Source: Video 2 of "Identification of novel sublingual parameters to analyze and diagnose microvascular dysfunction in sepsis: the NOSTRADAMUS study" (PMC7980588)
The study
The authors film small blood vessels under the tongue of intensive-care sepsis patients and healthy volunteers with a handheld sidestream dark field camera, and use GlycoCheck software to measure vessel density, red blood cell velocity and the perfused boundary region (an inverse measure of endothelial glycocalyx dimensions) in vessels 4 to 25 µm wide.

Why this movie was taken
It illustrates one sepsis patient's recording with and without automatic vessel detection and quality check; Video 1 is the healthy counterpart. There is no dye: green light (540 nm) is used to detect haemoglobin in passing red blood cells. Single view. In the overlay, green lines are vascular segments accepted as valid and yellow lines are rejected ones; segments are 10 µm long. The red lines are not explained in the paper. Acquisition was 23 frames per second, in 2-s clips of 40 frames; the file's playback speed relative to real time is not stated. No clock or scale bar is visible.

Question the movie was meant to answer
What does this patient's sublingual microcirculation look like, and which vessel segments does the software detect, accept or reject?

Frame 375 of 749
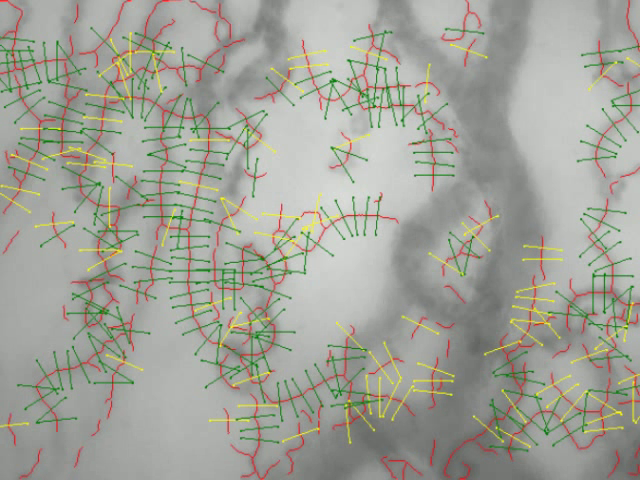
The bed under the tongue is a network in which arterioles feed capillaries that drain into venules, beneath a thin mucosa. Haemoglobin absorbs the 540 nm light, so the dark columns are red blood cells, while plasma, vessel wall and glycocalyx go unseen. The glycocalyx is a sugar-rich gel that normally keeps red cells off the endothelium. In sepsis it is damaged and cells move closer to the wall, which raises the perfused boundary region (PMC6657098).

This is the opening moment of a clip of about 40 captured moments, replayed just before without the overlay. There, taking segments as 10 µm apart and capture as 23 per second, red cells stream down the trunk at about 220 µm/s toward the pale island. In the curved branch they run the other way, at 150–220 µm/s, so the branch brings blood to the island's upstream end, where it probably joins. Two upstream tributaries merging favour a venule. Trunk and branch, each about 40 µm wide, exceed the 25 µm limit and carry no segments along their cores.

Accepted segments follow many finer vessels; rejections cluster at crossings and the trunk's lower outer flank. The isolated trace in the pale tissue is a real hook-shaped capillary, about 7 µm wide. It continues into an arc where single-file cells run toward the trunk at about 260 µm/s.

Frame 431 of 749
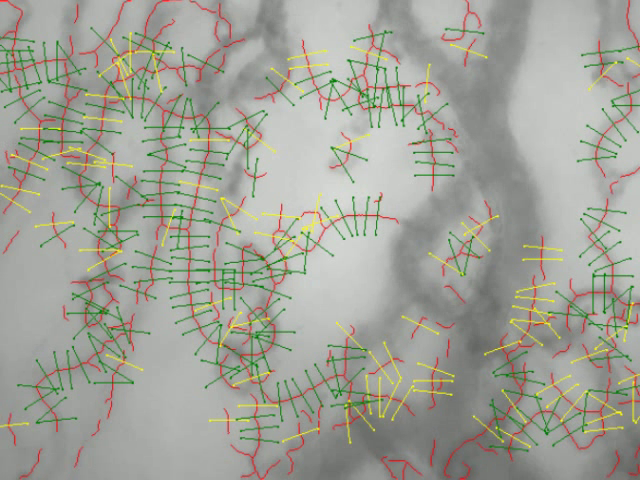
Red cells appear to stand still for most of this interval only because the movie holds one captured moment until about frame 429. At 431 the next moment appears, and the mottling in the trunk and the branch is rearranged while the vessel outlines barely move. Beside the pale island, the trunk now looks darker along its island side and paler toward its outer flank. In the unmarked showing of these same moments, cells stream down the trunk at about 220 µm/s, or roughly 10 µm between captured moments. Such a step could replace the pattern without letting any clump be recognised again here, although compression also alters the grain.

No vessel visibly opens, closes or changes calibre. The accepted and rejected segments are also unchanged, so the overlay appears to be a fixed verdict on this site rather than one that follows red cells moment by moment. An accepted line therefore does not by itself show that red cells are passing at this instant.

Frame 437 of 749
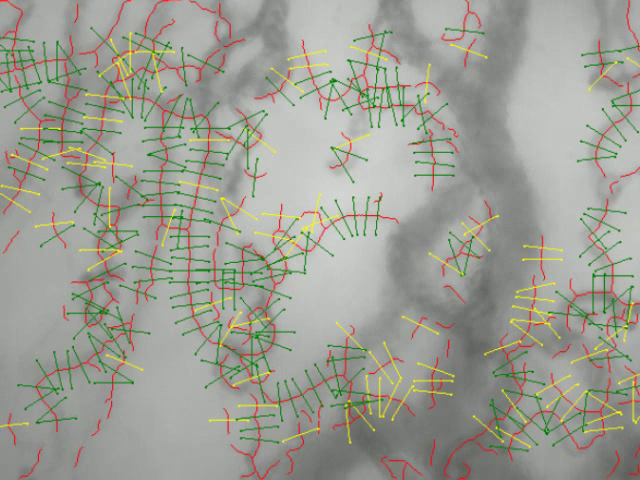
Blood keeps moving through the trunk and the curved branch, with no change in which main vessels carry red cells. This interval covers about 0.3 s of real time near the clip's start, and the grain in both columns rearranges while their form persists. Compression makes single clumps hard to follow beneath the overlay, but the unmarked showing of the same moments resolves them: cells run down the trunk and in the opposite sense around the branch.

The finer vessels are not all alike. In the wider of the paired vessels, about 14 µm across, the unmarked view shows cells moving at about 220 µm/s toward the arcade above. In its narrower partner no direction could be resolved, which is not evidence of stasis. Flow in the trunk alone would say little about them, because in sepsis the proportion of perfused small vessels is known to fall (PMC6657098).

The branch and trunk edges shift together by about 2 µm under the fixed segments, so this is tissue or camera motion rather than dilation; such drift could also mimic changes in column width.

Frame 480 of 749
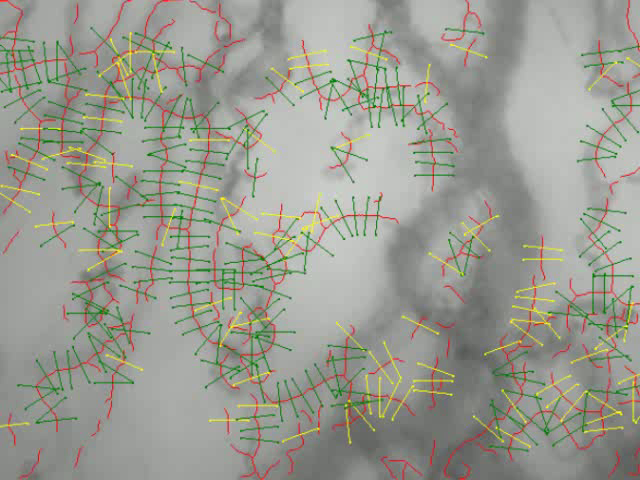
A thin capillary in the pale tissue beyond the trunk's outer flank fills with red cells during this interval, and it carries no segments of its own. It is invisible at first and a faint, complete-looking line by about frame 471–480. In the unmarked showing of the same moments, it holds no visible red cells for about 0.75 s. Then single cells enter from a small vascular coil and travel away from it at about 125–150 µm/s. They close up into a near-continuous column, and a gap follows them in from the coil. Focus alone would not make dark beads travel, so this is intermittent perfusion: a vessel cut off from red cells and then resupplied within a second.

The larger vessels stay filled. In the unmarked view, a deep oblique vessel on the far side of the network speeds up mid-clip from about 270 to 410 µm/s and then slows, perhaps with a pulse, although skipped recording frames could look the same.

The trunk and branch drift several micrometres toward the paired vessels, which themselves move less, so the mucosa is deforming a little; no vessel needs to have narrowed. The smudge beside the isolated trace is the hook-shaped capillary, displaced from its line by this drift.

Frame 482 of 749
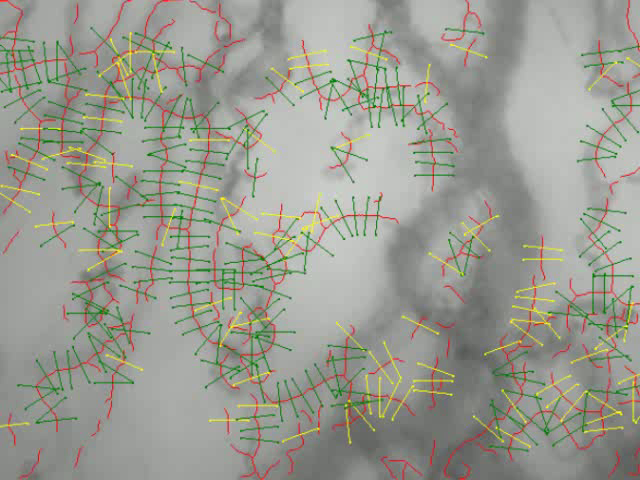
The patient's microcirculation shows no visible change over this interval, which spans no more than about 0.1 s at the end of the clip. Red cells fill the same trunk, curved branch and finer vessels, and the uneven packing inside the trunk beside the pale island keeps its pattern.

This should not be read as blood that has stopped. In the unmarked showing of the clip's last moments, cells are still streaming down the trunk at about 220 µm/s. The file also shows some captured moments twice and smooths fine texture, and either could hide one such step. Tissue holding still together with the cells fits the same explanation.

The paired fine vessels bearing long runs of accepted segments keep continuous columns. In the wider one, the unmarked view still shows red cells moving at this phase, so a smooth column under the overlay is compatible with flow; the narrower one remains unresolved.

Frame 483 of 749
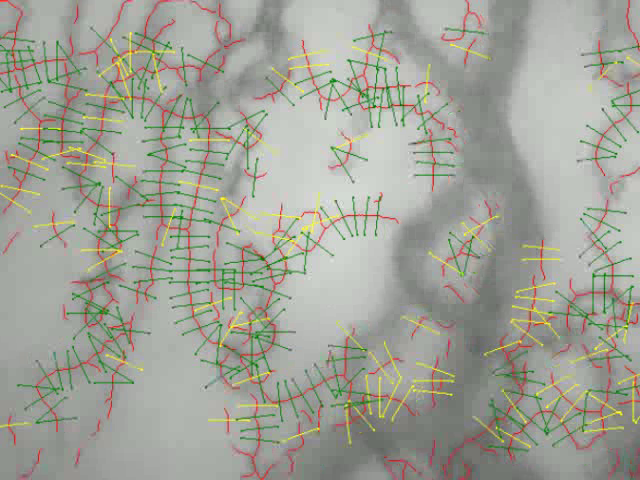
The recording has returned to its first captured moment, so nothing new happens to the vessels here. Both edges of the trunk, the curved branch and the pale island step together toward the trunk's outer flank, which undoes at once the drift that had built up over the clip. Constriction or dilation would move a vessel's opposite walls toward or away from each other, and even tissue movement would not restore the opening arrangement so exactly.

The capillary beyond the trunk's outer flank vanishes at the same step because the replay begins before its red cells arrive, not because it has emptied again.

The mottling inside the trunk has turned smooth and blocky, which comes from video compression rather than cells spreading evenly. Grain in these marked frames is therefore a weak guide to flow; the unmarked showing of the same moments is the better evidence that red cells are moving.

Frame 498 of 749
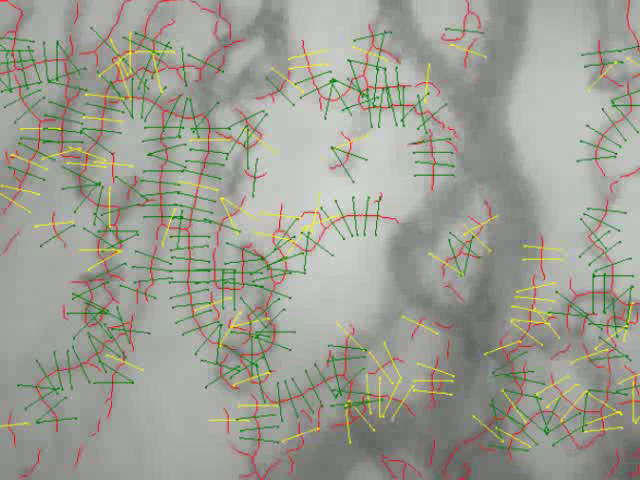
The same vessels remain filled with red cells as the opening 0.5 s or so of the clip runs again. The trunk again looks densest along the lower pale island, with a paler outer flank, but this interval replays moments already shown, so the return of that pattern is not independent evidence that it lasts. Averaged over the unmarked clip, the extra darkness sits at the island's downstream end. There the end of the branch and another vessel cross the trunk, while higher up the outer flank is the darker side. Overlapping columns therefore explain it better than two streams of different red-cell content running side by side.

Blood in the branch does not leave the trunk and rejoin it. In the unmarked view its cells run toward the island's upstream end, against the trunk's direction, and are probably supplied by the limb below the island.

The smooth look at frame 483 gives way to uneven detail, supporting compression as its cause. The smudge beside the isolated trace is the hook-shaped capillary. The thin capillary beyond the trunk's outer flank is in its empty phase.

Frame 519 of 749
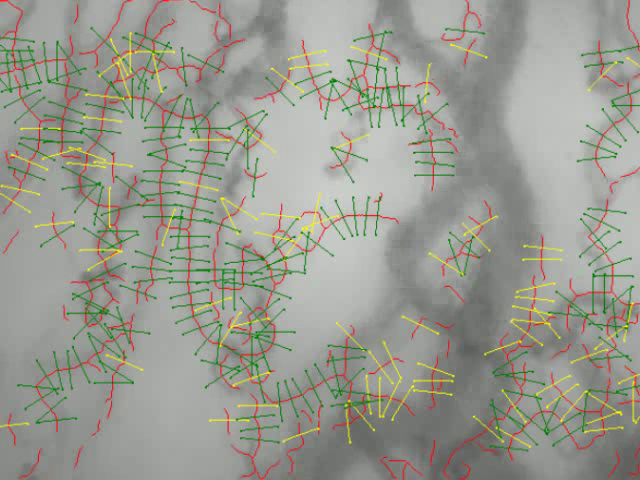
Red cells keep filling the same trunk, curved branch and fine network while the middle of the clip replays, and no large vessel visibly opens or closes. Beside the pale island, the trunk's lower island side stays denser while finer mottling changes, which fits cells passing through a place where vessels overlap. In the unmarked showing, the trunk's pattern is replaced too fast here to follow, while the deep oblique vessel runs faster than at the start. A pulse of flow could explain both, though so could skipped recording frames.

In the pale tissue, the patches by the isolated trace are clearer and displaced from the drawn line. They belong to the hook-shaped capillary, carried away from its line by tissue drift. The hook and the arc leading from it look beaded because red cells pass in single file with plasma between them. The unmarked view shows the arc's beads moving toward the trunk at about 260 µm/s in the clip's opening third, although their motion could not be followed at this faster phase.

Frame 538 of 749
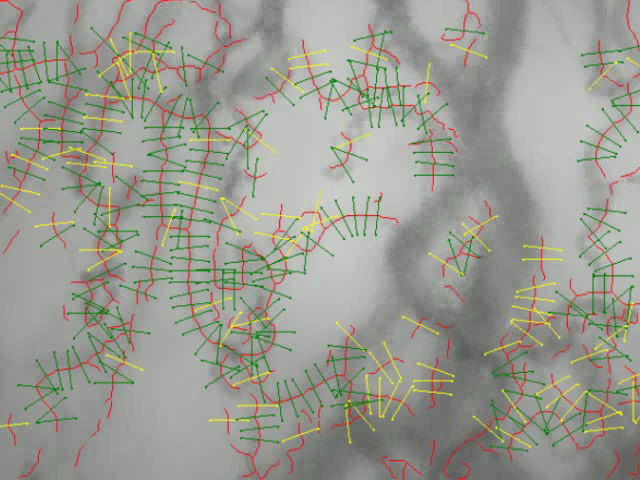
The faint thin line that appears in the pale tissue beyond the trunk's outer side is a capillary receiving red cells. It carries no segments, so the fixed overlay misses it. This interval replays the late part of the clip. In the unmarked showing, cells enter this capillary in single file from the small coil beside it, close up into a column, and are followed by a gap. Their travel along the vessel makes intermittent perfusion likelier than a vessel merely coming into focus. It remains one filling event shown again, not a second one.

The main vessels keep their red-cell filling, and the trunk and curved branch hold their calibre while they drift together toward the paired vessels. In the unmarked view, cells stream down the trunk and toward the island's upstream end in the branch, again at speeds like those at the start.

The patches by the isolated trace have faded. The hook-shaped capillary remains visible at this phase in the unmarked view, so compression or slight focus change is likelier than emptying.

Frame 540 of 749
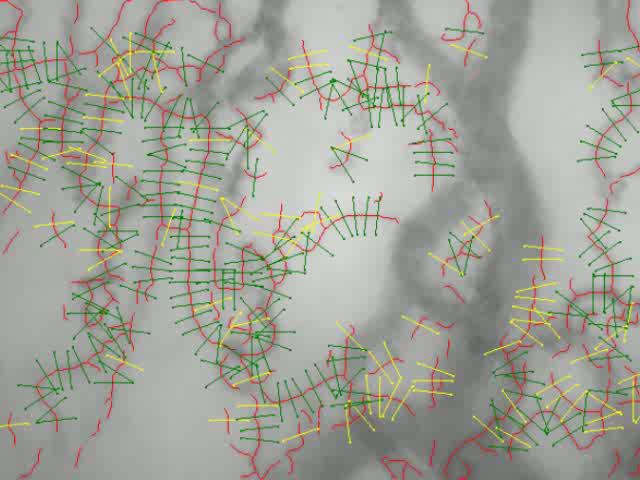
The clip restarts again, so the step seen here is a jump back in recorded time rather than an event in the tissue. Both edges of the trunk, the curved branch and the pale island move together toward the trunk's outer flank and land in their opening arrangement, as at frame 483. No vessel changes calibre or gains or loses its supply of red cells because of it.

The thin capillary beyond the trunk's outer side disappears for the same reason: the opening moments precede the arrival of its red cells. Its disappearance is therefore no sign of emptying, and the earlier reading of a real, unmarked capillary stands.

Red-cell mottling in the trunk turns smooth and blocky again, so compression hides passing cells here. Part of the smudge by the isolated trace persists and shifts with the bed, as the hook-shaped capillary should. The finer columns remain filled, with their flow not readable from these frames.

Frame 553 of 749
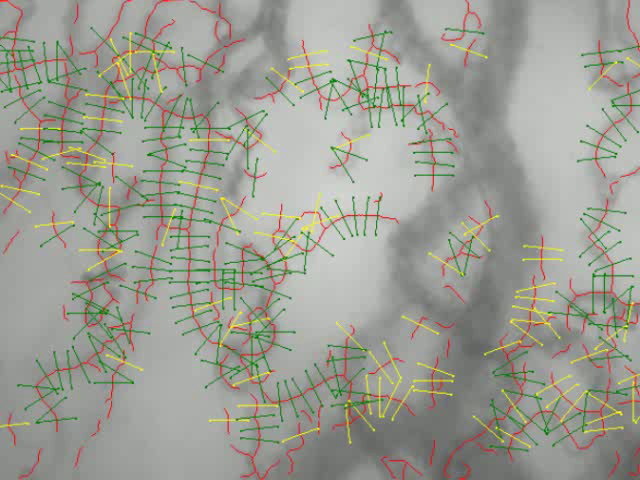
The trunk, curved branch and finer network stay filled with red cells while the opening 0.4 s of the clip replays, and no large vessel is seen to open or empty. By the end the branch looks slightly slimmer and the pale island wider and more sharply bordered. The branch and trunk have begun the clip's slow drift toward the paired vessels, about 2 µm so far, and the video's detail sharpens, so this is not evidence of constriction.

Red cells in the trunk look densest near the lower junction with the branch. In the averaged unmarked clip that spot is where several vessels overlap, so a strengthening or weakening contrast along the island side is more likely focus and compression than a change in merging streams.

The smudge by the isolated trace, the hook-shaped capillary, stays faintly present. In the unmarked view at this phase, single-file cells run from it along the arc to the trunk, and the wider of the paired vessels also flows. Its narrower partner remains unresolved.

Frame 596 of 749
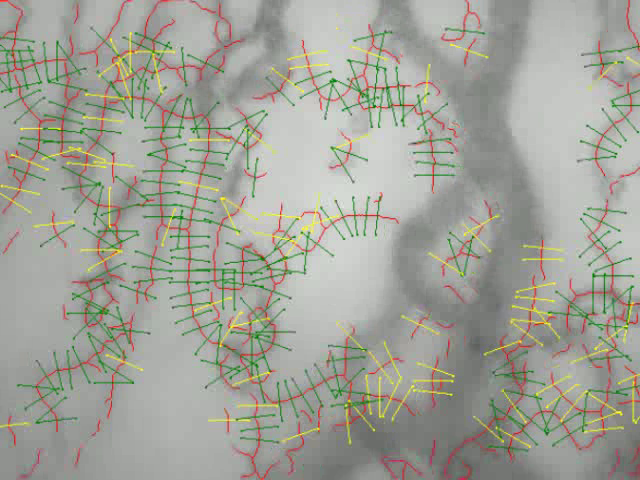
The thin capillary beyond the trunk's outer flank fills with red cells again as the rest of the clip replays: its pale path gains a faint continuous line late in the interval and loses it at the end. The loss coincides with the recording jumping back to its first moment, so this is the same filling event shown again rather than repeated stop-and-go flow.

The trunk, branch and island drift together toward the paired vessels by about 4–5 µm and then snap back at the restart. The apparent sway is thus one slow drift replayed, not a breathing or pulse rhythm. The paired vessels move less and partly in another direction, so the mucosa is being slightly deformed or turned. Walls carried together do not indicate constriction or dilation.

The drift has a cost for measurement: red-cell columns slide out from under segments fixed in place, so some accepted segments are no longer centred on their vessel. The hook-shaped capillary beside the isolated trace shows this clearly, lying displaced from its own drawn line.

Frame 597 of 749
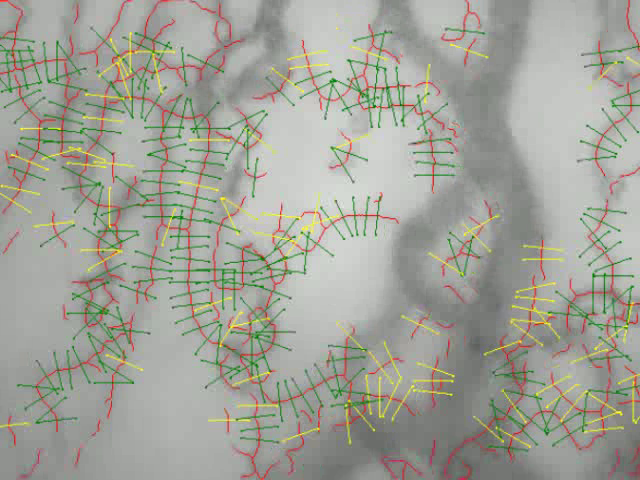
The patient's microcirculation shows no visible change here: red cells fill the same trunk, curved branch and finer vessels, and the pattern inside each column stays put along with the surrounding tissue. The frames sit at the clip's restart, where its first captured moment is probably shown twice, so this is not blood at a standstill.

At 23 frames per second, a red cell at 100 µm/s would advance about 4 µm between true successive moments. In the unmarked showing, cells in the trunk and the wider paired vessel advance about 10 µm, and those in the fine vessel beyond the outer flank about 4–6 µm. Compressed columns could hide even the larger step. The stillness of the paired fine vessels here therefore cannot separate flowing from stalled vessels.

Because moments repeat and the clip loops, file frames are not an even clock, and recurrences in this movie should not be timed as a physiological rhythm.

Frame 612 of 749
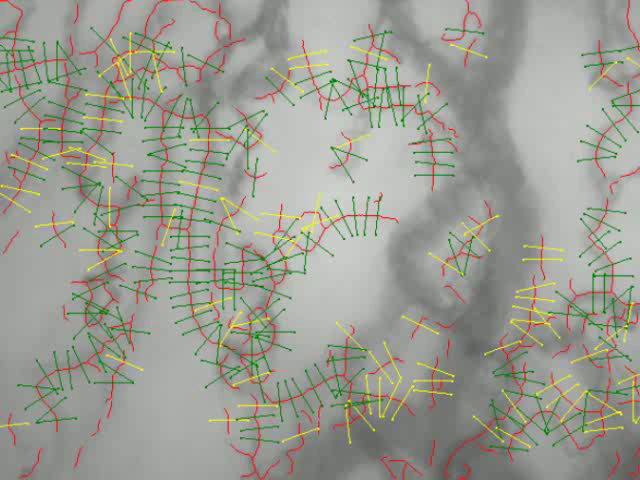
Red cells keep filling the trunk, the curved branch and the finer network as the clip's opening half-second replays. The trunk's outer edge and the branch's outer edge both move away from the trunk's outer flank by about 2 µm. This is the start of the recorded drift seen in each earlier replay, so the vessels are being carried rather than changing calibre.

At the end, the branch's lower arm, near the island's downstream end, looks thinner and paler on its island side, and the upper arm looks unevenly banded. Cells do run through this branch in the unmarked view, toward the island's upstream end, so uneven packing is real in principle. However, detail sharpens across the whole bed in the same frame, so lighter compression is the likelier cause of this particular thinning.

The thin capillary beyond the trunk's outer flank is at its empty phase. No displaced gap can be followed in the paired fine vessels beneath the overlay.

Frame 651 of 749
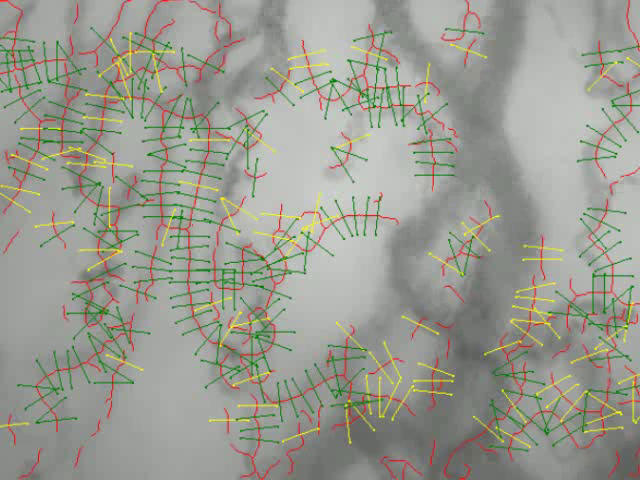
The thin capillary beyond the trunk's outer flank again passes from no visible red cells to a faint continuous line as the middle and end of the clip replay, while the trunk, curved branch and finer network stay filled throughout. The unmarked showing identifies this as red cells entering in single file from the adjacent coil. The overlay marks no segment along the capillary, so a fixed set of segments cannot register its filling.

The trunk and branch drift toward the paired vessels together, as in the earlier replays, so neither constriction nor dilation is needed to explain their shift. The branch's lower arm regains a broad, even column and then looks thin and pale on its island side as detail sharpens across the bed. That repeat weakens the plasma-gap idea at frame 612 and favours compression.

The patches beside the isolated trace, the hook-shaped capillary, become clearer late in the interval. The fine vessel beyond the trunk's outer flank ends up beaded. In the unmarked view at this phase, red-cell clusters move along it at about 95 µm/s toward the coil, so this beading is at least partly cells separated by plasma.

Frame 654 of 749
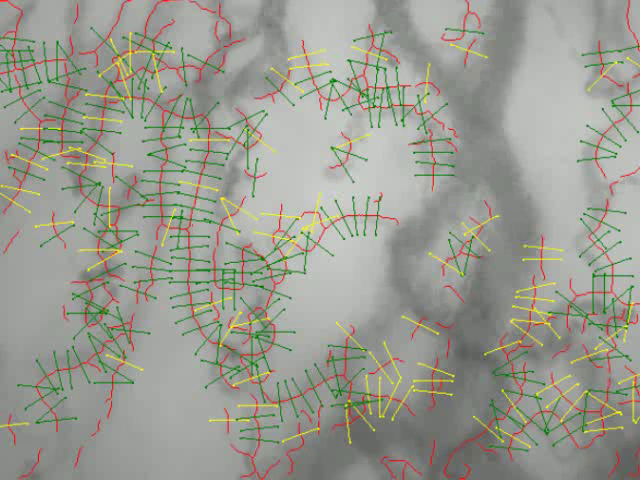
The patient's red cells stay in the same trunk, curved branch and fine vessels, with no visible opening, emptying or change of calibre. The trunk's walls and the pale island hold almost still, and its mottling alters only faintly. This is a fraction of a second at the clip's end, where moments repeat and compression smooths the columns, so the brief stillness does not indicate stalled blood.

The fine vessel beyond the trunk's outer flank shows what the drift costs the measurement: its red-cell column lies on the trunk side of its drawn centreline, yet the accepted segments across it remain. By this phase the tissue here has moved about 4–5 µm sideways. The average perfused boundary region differs by only about 0.3 µm between septic patients and healthy people (2.34 against 2.04 µm, PMC6657098), so uncorrected drift could matter greatly. Whether the software corrects for it is not shown.

In the unmarked view at this phase, this same vessel carries red cells toward the coil at about 95 µm/s, so it is perfused.

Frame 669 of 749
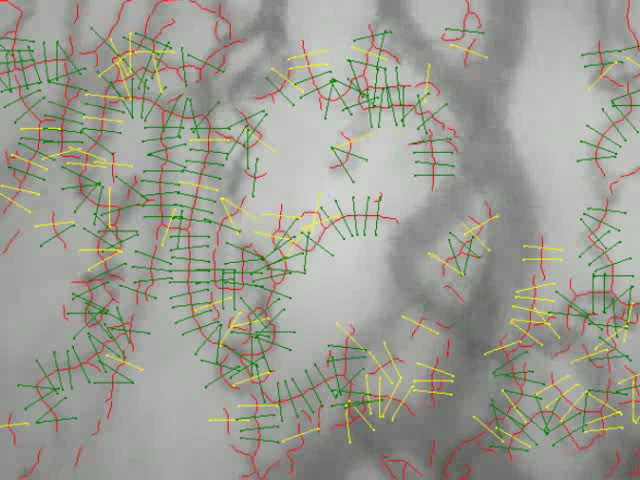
The patient's red cells still fill the same trunk, curved branch and finer network as the clip restarts and runs through its opening half-second again. No large vessel opens, empties or changes calibre. The branch's lower arm has regained a broader, more even column while fine detail softens across the bed. This again favours compression over a plasma gap refilling or a true widening, while trunk and branch return to their opening position and begin the same small drift.

As the fine mottling smooths, the trunk's denser column on the lower island side becomes distinct. Its survival when small-scale texture is lost shows that it is not just compression grain. It lies where, in the averaged unmarked view, the branch's end and another vessel cross the trunk, so overlap is the best explanation and side-by-side streams are not needed.

The beading in the fine vessels softens with the rest of the detail, and the thin capillary beyond the trunk's outer flank is again at its empty phase. Neither is a new change in flow.

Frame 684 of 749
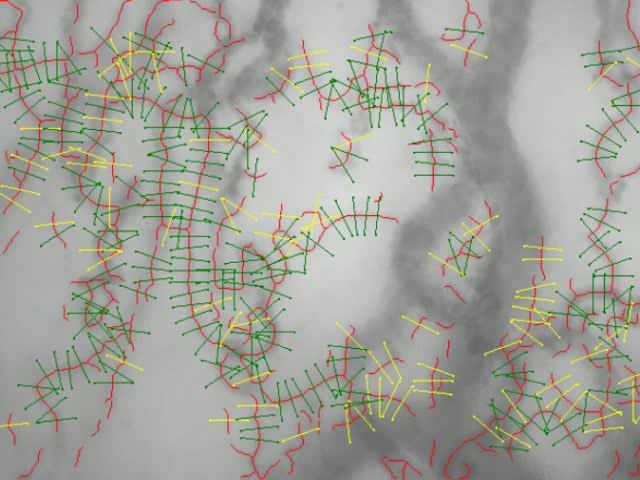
The patient's red cells keep filling the same trunk, curved branch and finer network, with no visible opening, emptying or change of calibre. The clip runs on to about its midpoint, when only isolated cells have entered the thin capillary beyond the trunk's outer flank in the unmarked showing. It is then cut short. At the end the picture jumps back to the opening moment, so both the branch's outer edge and the trunk's outer edge step toward the trunk's outer flank together.

The branch's lower arm looks thinner and more patchy, and the trunk's lower island side breaks into mottling, at that same jump. Because the moment and the encoding both change there, this pairing says nothing about a plasma-rich gap in the branch or about streams in the trunk.

The patch beside the isolated trace clears while most texture is still smooth, as expected of the hook-shaped capillary. In the unmarked view, the trunk's cells move too fast to track at this middle phase, so losing their pattern here does not mean slowing.

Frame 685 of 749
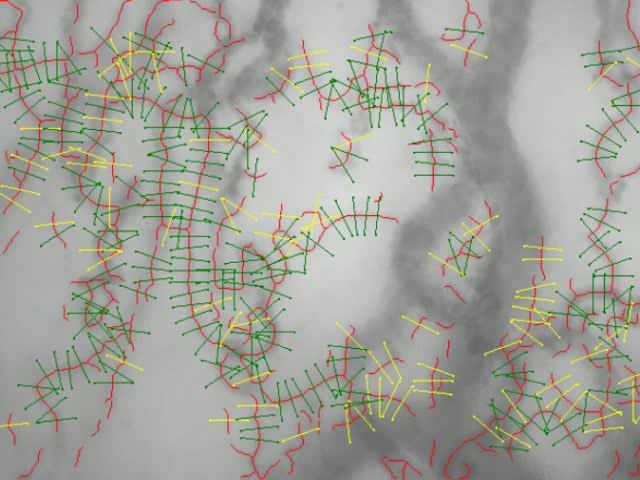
The patient's microcirculation shows no visible change over this single step: red cells fill the trunk, curved branch and finer vessels in the same pattern, and the surrounding tissue holds equally still. Both frames show the clip's opening moment, the same one held at frame 375, so the stillness is not evidence of stalled blood.

The mottled trunk, the patchy lower arm of the branch and the hook-shaped capillary beside the isolated trace all persist unchanged. Because the moment is repeated, that persistence adds no independent support for uneven red-cell packing. The paired fine vessels keep their columns without a displaced gap, as they must in a repeated moment; the unmarked showing is the place to read their flow.

